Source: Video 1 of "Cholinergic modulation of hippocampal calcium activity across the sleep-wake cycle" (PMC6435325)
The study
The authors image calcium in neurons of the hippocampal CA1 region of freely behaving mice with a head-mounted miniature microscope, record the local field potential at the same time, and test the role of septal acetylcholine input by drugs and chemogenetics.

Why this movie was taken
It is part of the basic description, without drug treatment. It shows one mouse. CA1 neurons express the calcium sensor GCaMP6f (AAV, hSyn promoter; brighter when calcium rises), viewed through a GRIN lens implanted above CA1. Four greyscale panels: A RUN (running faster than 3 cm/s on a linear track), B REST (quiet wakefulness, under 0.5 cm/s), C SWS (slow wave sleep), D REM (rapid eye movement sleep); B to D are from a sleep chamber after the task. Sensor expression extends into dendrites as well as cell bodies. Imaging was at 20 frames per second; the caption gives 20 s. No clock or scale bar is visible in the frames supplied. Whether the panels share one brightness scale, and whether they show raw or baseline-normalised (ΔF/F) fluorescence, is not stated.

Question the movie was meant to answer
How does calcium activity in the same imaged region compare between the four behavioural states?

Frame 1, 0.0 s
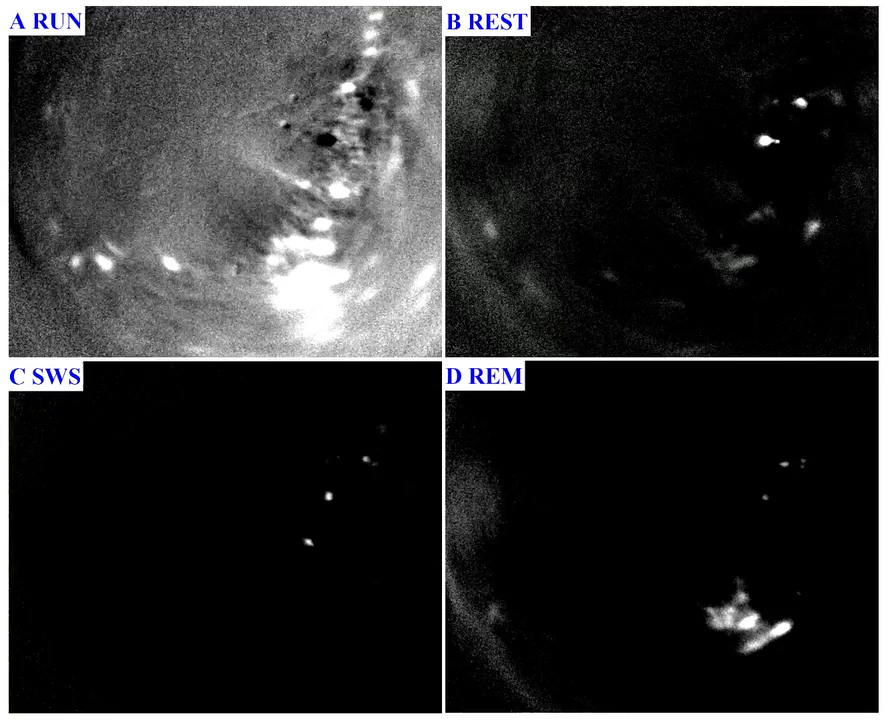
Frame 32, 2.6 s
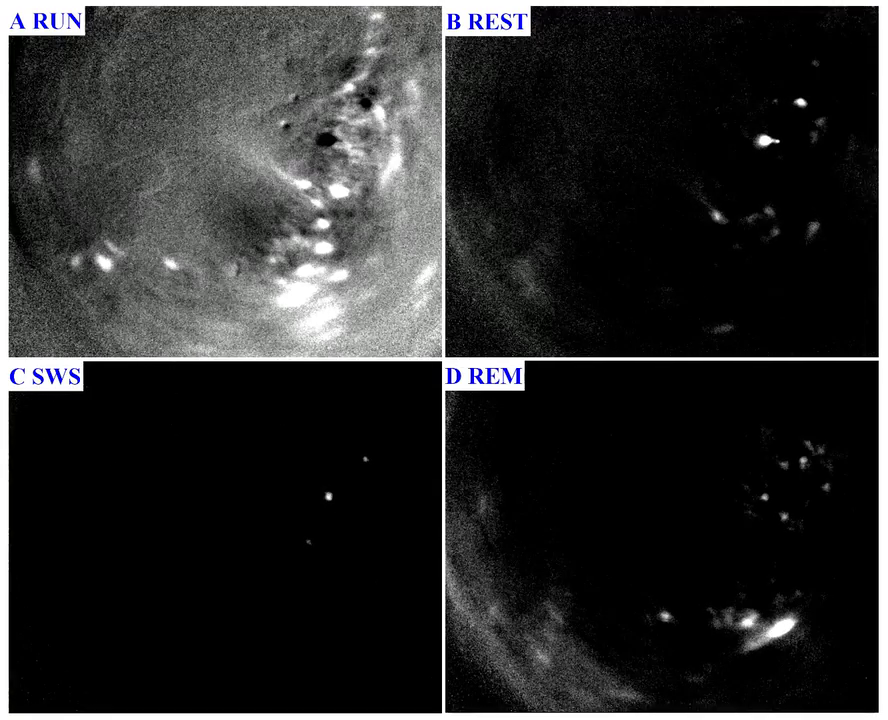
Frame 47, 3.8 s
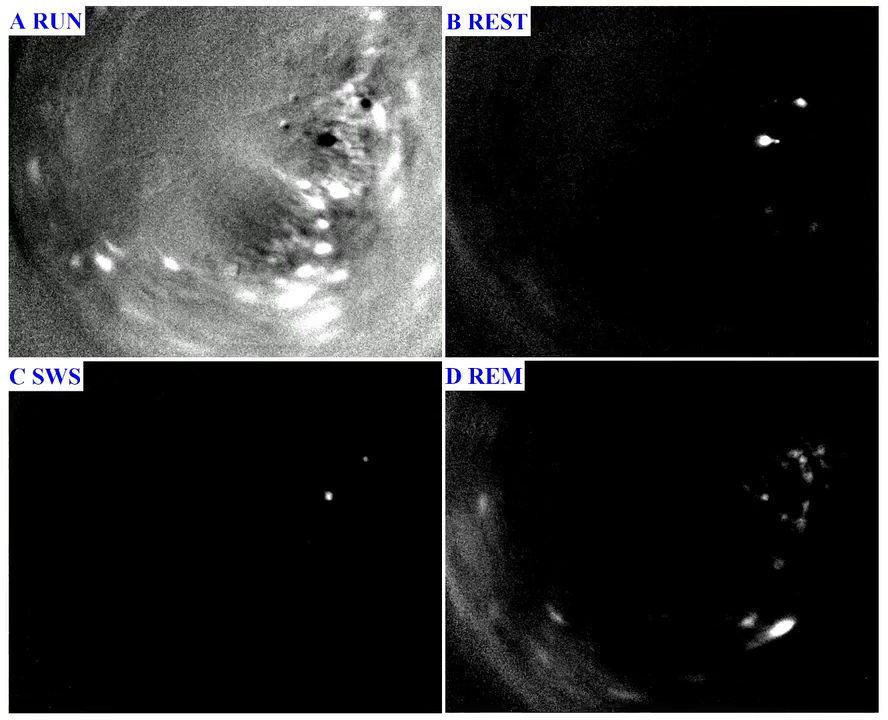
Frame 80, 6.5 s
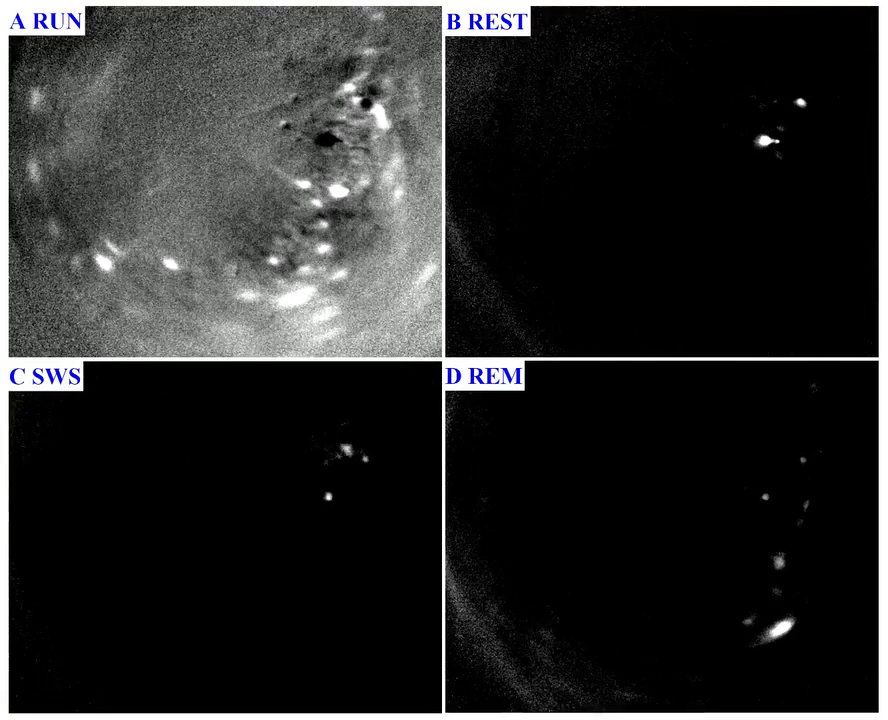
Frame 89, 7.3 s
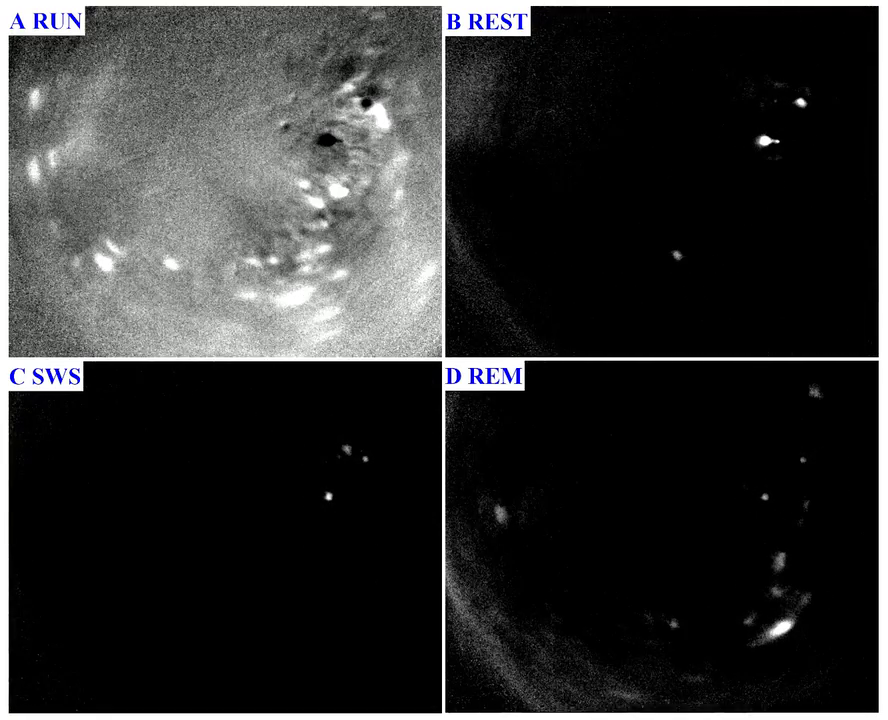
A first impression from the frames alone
Active cells lie on a peripheral arc, and most visible processes point inward toward an empty centre. Frames: in every state discrete cells sit mainly along an arc near the field margin, and the centre stays almost free of somata. Thin processes on the cell-rich side mostly extend inward in the same direction: RUN at 0.5, 2.6, 9-11 and 16 s, REST at 2.6, 8.5 and 13.6 s, REM at 11-16 s, and the SWS patch at 5.7 s. The distant RUN streak also tilts inward. Knowledge: CA1 pyramidal dendrites run parallel and perpendicular to a thin, curved cell layer. Inference: the focal plane may cut a curved layer obliquely, with somata in focus on the arc and dendritic layers in the centre. RUN's central haze would then be largely dendritic or axonal calcium, and the movie could separate soma from dendrite signals in all states. The notes treat each process singly and do not explain the shared orientation.

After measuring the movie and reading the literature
Cell crescent is real; inward tails only local
In this view of a mouse hippocampus active cells form a crescent around a nearly empty centre, but the streaks point inward only on the right-hand side and run along the rim elsewhere, and the cause, an obliquely cut cell layer or lens distortion, cannot be settled from the movie.

What decides the cause, a z-stack or beads through this lens, is not available, and my automatic test did not support a general inward rule.

The first half of the finding stands for this one field. None of 205 high-contrast detections lies within 50 px of the fitted centre, and 2 of 87 in RUN, whose display is not clipped, lie in the upper-centre box. REST and REM agree (0 of 42, 0 of 68); SWS has only 8 detections. The shape is a thick crescent, right and below, not a ring.

The second half is local. On the inner right, elongated bodies lie along the radius (cos2 +0.53, 27 unique positions), and 7 of 8 tails I picked there by eye point within 45 degrees of the centre. On the inner left the long axes are tangential (-0.66, n=14), as in the outer field (-0.42, n=70). All inner blobs together do not converge better than shuffled axes (p=0.23); they share one tilted axis (R=0.71). The automatic tail test found 16 of 61 inward, as expected by chance, and 3 of 6 on the inner right. With the panel centre the right-side value falls to +0.11, so only the tangential part is robust to the choice of centre. None of 8 panels in the other two movies has an empty centre.

CA1 is a thin convex sheet with dendrites perpendicular to it (established knowledge), and the paper's histology shows such a band under the lens site. A plane through a tilted dome would give a crescent with dendrites leaving in roughly one direction. I hold this as the likeliest account, about even odds; it is inferred. The rim streaks may be optical: GRIN lenses have separate tangential and sagittal foci and edge cells are usually distorted. But the other panels are not consistently tangential at the edge. Patchy expression could also leave the centre empty.

The idea that RUN's central haze is dendritic calcium gets little support. It follows cell-poor regions (r up to 0.86) and, after removing the edges, correlates 0.25 with cells but 0.65 with arc gaps. Shared neuropil or scatter could give this.

The source paper describes dendritic expression and a soma-free neuropil mask; nothing I opened there shows the arc or orientation. Imaging along the CA1 somatodendritic axis by design is published (PMC9249394). What is left is one field with known anatomy, known optics, or both.

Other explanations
OPTICS ALONE, about 25%. GRIN astigmatism has separate tangential and sagittal foci (PMC10838304). FOR: tangential outer streaks here (n=70), Video 3D tangential (n=23) and 3C radial (n=41). AGAINST: inner right and left behave oppositely; thin tapered tails; outer blobs of the other panels are not consistently tangential (2A -0.03, 2B -0.50, 2C +0.22, 2D +0.16, 3A +0.15, 3B -0.12, 3C +0.38, 3D -0.98; n=3 to 21), though lenses and crops may differ.
PATCHY EXPRESSION, SURGERY OR SCAR, about 15%. FOR: other panels show one-sided patches. AGAINST: does not by itself explain tails.
OTHER OR MIXED, about 10%.
SEPARATE SUB-CLAIM, RUN haze mainly dendritic or axonal calcium, about 15%. AGAINST: the centre trace follows cell-poor regions (r 0.86 with the top, 0.75 with the lower-right corner) and cells at 0.66; after regression on edges r=0.25 with cells; its local variation is lowest (10.8 v 18.6 in gaps, 53.3 at cells). FOR: after the same regression r=0.65 with arc gaps, as shared neuropil would give. Scatter and out-of-focus cells remain possible.
DISPLAY CLIPPING darkens B-D but not RUN.

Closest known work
All opened by passages only. PMC6435325 (source): dendritic neuropil signal and soma-poor area; no orientation analysis. Nearest other paper, PMC9249394: CA1 imaged along the somatodendritic axis in awake mice by two-photon microperiscope; the same axis is wanted, but by design and with resolved dendrites, where here an accidental one-photon oblique cut is only inferred. PMC10153397: soma, apical and basal dendrites separated by position, in CA3, two-photon. PMC10838304 and PMC12048154: GRIN astigmatism and peripheral distortion, two-photon lenses. PMC12068630: says cells at the lens edge are usually distorted and may be excluded. PMC10362196: dorsal CA1 one-photon protocol, nothing matching in the passages returned. PMC6338468 (listing only): striatal soma and neuropil signals. Left as new: only the mixed orientation map of this one field.

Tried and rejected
Single circle fit: poor (26 px residual). First low-threshold tail score: 25 inward, 22 outward at r 90-150, with rim noise detected as cells; replaced by high-contrast cells, still null. Head-tail correlation (RUN 0.30 to 0.97) cannot separate optics from dendrites, because both follow the head. Persistent spots as an optical control: the REST spot has an outward knob, and SWS clipping hides faint tails, so inconclusive. Angle and radius cuts were set after seeing the maps, so p values are descriptive. A check blobs may repeat a cell between panels; a check uses unique positions.

